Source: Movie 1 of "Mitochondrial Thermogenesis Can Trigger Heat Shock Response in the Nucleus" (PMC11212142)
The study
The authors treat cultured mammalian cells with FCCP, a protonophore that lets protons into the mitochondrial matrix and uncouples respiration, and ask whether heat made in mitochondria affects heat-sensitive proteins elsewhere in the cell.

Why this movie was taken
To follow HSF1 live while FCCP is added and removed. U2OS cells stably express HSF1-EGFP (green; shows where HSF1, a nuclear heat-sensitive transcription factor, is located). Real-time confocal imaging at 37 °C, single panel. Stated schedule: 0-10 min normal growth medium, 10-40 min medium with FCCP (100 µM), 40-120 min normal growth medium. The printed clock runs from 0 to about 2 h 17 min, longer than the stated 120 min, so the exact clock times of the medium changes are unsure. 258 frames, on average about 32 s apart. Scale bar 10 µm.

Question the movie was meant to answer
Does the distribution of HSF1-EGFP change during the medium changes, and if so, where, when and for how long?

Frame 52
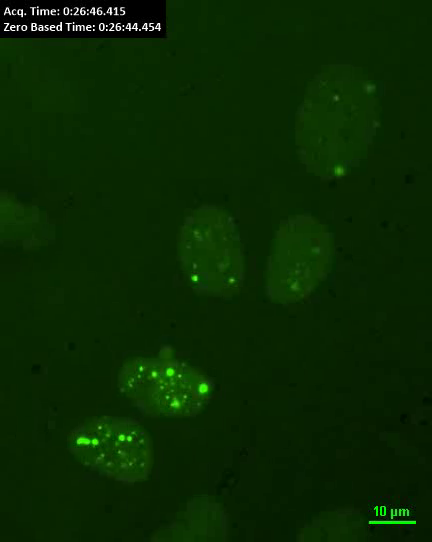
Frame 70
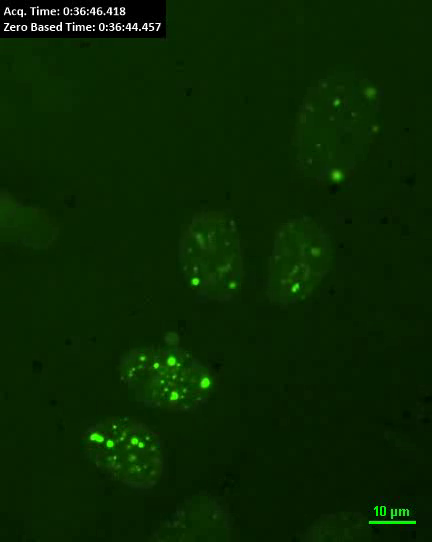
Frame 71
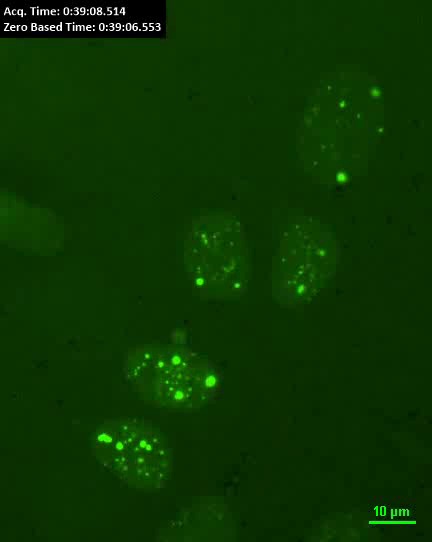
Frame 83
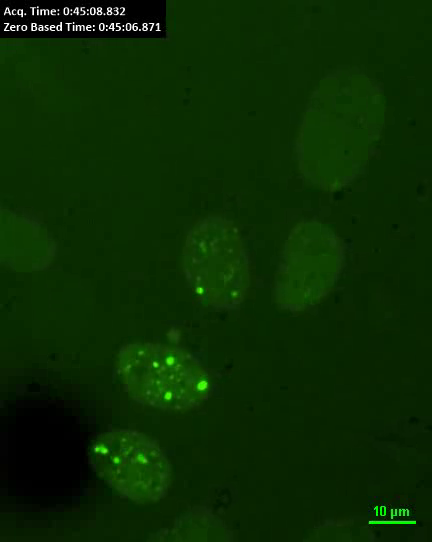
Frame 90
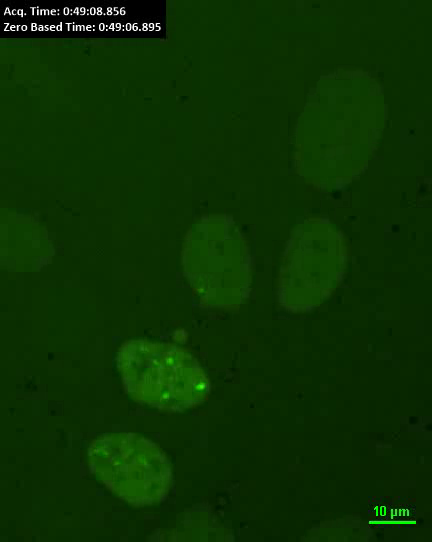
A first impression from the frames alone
Nuclei that cluster HSF1 first are generally the last to release it. Seen: onset order is bright nucleus beside the micronucleus (about 14 min), lower bright nucleus (about 15), left member of the dimmer pair (about 18), uppermost (about 19), right member of the pair (about 23). Clearing order is nearly the mirror image: uppermost and right member by about 45 min, left member about 49-50, lower bright about 50, bright nucleus beside the micronucleus about 61. Inference: a shared stress signal rising and falling past cell-specific thresholds would give this pattern, with HSF1 amount as one threshold setter. An alternative is spatial: the early-on, late-off nuclei lie together on one side of the field, so uneven FCCP delivery and washout could give the same order. Brightness and position are confounded here.

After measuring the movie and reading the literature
HSF1 clusters clear as a wave across cells
In five nuclei, those that clustered HSF1 first mostly released it last, but among 73 nuclei in the wide view of the same dish this held in only about three pairs in five, and release time mainly followed position: by 50 minutes 16 of 16 nuclei on the right had cleared and only 3 of 24 on the left.

Not settled first: the cause of the spatial pattern is untested, because no tracer was used and the flow direction is unknown. One part of my first reading failed on checking and is withdrawn below.

HSF1 gathers into nuclear foci when these U2OS cells receive FCCP and disperses after washout. The reader noticed that nuclei starting first finish last. In 5 of 5 nuclei of Movie 1 the ranks nearly mirror: onsets 15.3 to 25.3 min, clearings 52.7 to 44.6 min, rho -0.97 at 10% of own peak and -0.90 at half-maximum. Two pairs nearly tie at clearing.

Movie 2 shows the same dish in wide view, so it enlarges the sample but is not a repeat. Among 73 nuclei the mirror is weak: 1627 of 2478 pairs at 20% of peak and 1467 of 2456 at half-maximum. With position controlled, r is -0.34 (95% -0.51 to -0.15) and -0.18 (-0.40 to 0.04). Without the five Movie 1 nuclei the residual rho is -0.27.

Clearing instead follows place. By 50.1 min, 16 of 16 nuclei on the right had cleared, 23 of 33 in the middle and 3 of 24 on the left. The trend survives control for intensity, peak, cell density, background and onset. It is about 4.4 min per 100 um, enough for about 2 of the 8 min spread in Movie 1. Uneven medium exchange would fit, and Figure 3B draws side-to-side flow. Against this, onset barely follows x, background shows no front, and the HEK field has no significant x gradient.

Onset goes with foci peak (r -0.70 to -0.89), partly because late starters have less time to grow, and with starting HSF1-EGFP after position control (-0.39). I had said strong responders also clear late. With own-peak thresholds they do not (0.17 and 0.15, not significant); only a fixed threshold shows it (0.35). Starting HSF1-EGFP does not predict clearing once position is controlled.

HEK293T Movies 6 and 7 give the independent test. Fixed thresholds give rho about -0.4 (60-79 nuclei), but own-peak thresholds give 0.06 and -0.08, and peak control leaves nothing.

So the observation stands for five nuclei; one shared threshold for onset and release is only partly supported. Text passages, Figures 3, 4, S4 and S5 and the SI Methods report averages or stills, not cell order or position. The nearest opened paper is the source itself. A likely closer paper, PMC7135912, could not be opened. The useful caution is that averaged recovery can hide clearing times differing by over 15 min between sides of one field.

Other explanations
Shared signal crossing the same cell-specific threshold up and down. For: Movie 1, 5 nuclei; Movie 2 partial r -0.34 at 20% of peak, -0.32 with peak also controlled; right-hand band rho -0.63, n=26. Against: half-maximum interval includes zero; left and middle bands -0.32 and -0.24, not significant (n=24, 23); residual rho -0.27 (p 0.03) without the five Movie 1 nuclei; HEK null with own-peak thresholds. 15% as main cause; a modest contribution in U2OS is not excluded.
Uneven delivery and washout producing both times. For: clearing gradient. Against: onset hardly follows x (rho 0.28; slope 0.14 min per 100 px); over the Movie 1 cells the gradient predicts about 2 of the 8 min spread, and three of them clear 4.5-5.9 min later than the fitted surface; background brightness steps together in left, middle and right bands at the sampled 3-frame spacing, with no moving front. That background may not report FCCP, so this is weak evidence. 10% as sole cause.
HSF1-EGFP amount alone. For: the two brightest Movie 1 nuclei start first. Against: no relation to clearing after position control; in HEK no significant relation to onset or clearing, and several of the 20 brightest nuclei barely form foci. 5%.
Fixed-threshold detection. For: explains the HEK relation, gone after peak control (-0.004 to 0.03). Against: Movie 1 persists with own-peak thresholds. About 15% as main cause in Movie 1.
Local density, focus or cell state differing from left to right: density is not correlated with clearing (0.15, p 0.20), the others untested. 30% for the gradient.

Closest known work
Nearest opened: PMC11212142 (source): the same movies, reversible foci, mean counts only. Left as new: per-nucleus times, their weak mirror relation, and the clearing gradient in one dish.
PMC3704536 (opened, passages): HSF1-eGFP nuclear stress bodies in living HeLa cells and exchange kinetics after heat shock; no order across cells in the passages read.
PMC11863153 (opened, passages): in vitro HSF1 droplets form more readily at higher HSF1 concentration, which makes earlier onset in brighter nuclei expected; no cell ordering.
PMC12918812 (opened, passages): HSF1 condensates across stresses; no onset/clearing order in the passages read.
PMC7135912 (Gaglia et al. 2020; could not be opened): recalled as treating cell-to-cell differences in HSF1 foci dissolution; a lead only, so novelty is not settled.
PMC5014549 (abstract only): assembly and disassembly stages within stress granules.

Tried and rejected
Strong response as the cause of late clearing: rejected for own-peak thresholds (r 0.17 and 0.15, not significant), kept only as a fixed-threshold effect. Starting intensity as the cause of late clearing: raw rho is negative (-0.53), the opposite of the proposal, and goes after position control. Local cell density as the cause of the gradient: not correlated. Background as a tracer: no front found; uninformative on FCCP itself. Leaving out the leftmost strip: gradient survives, rho -0.69. Seven lost, dead or non-responding wide-view nuclei excluded. HEK cells followed across the movie cut by template matching, 312 of 336 kept; gap length unknown, so only ranks used. Tracking of nuclei in Movie 2 was checked by matching the five Movie 1 nuclei, whose times agree, not by hand for all.

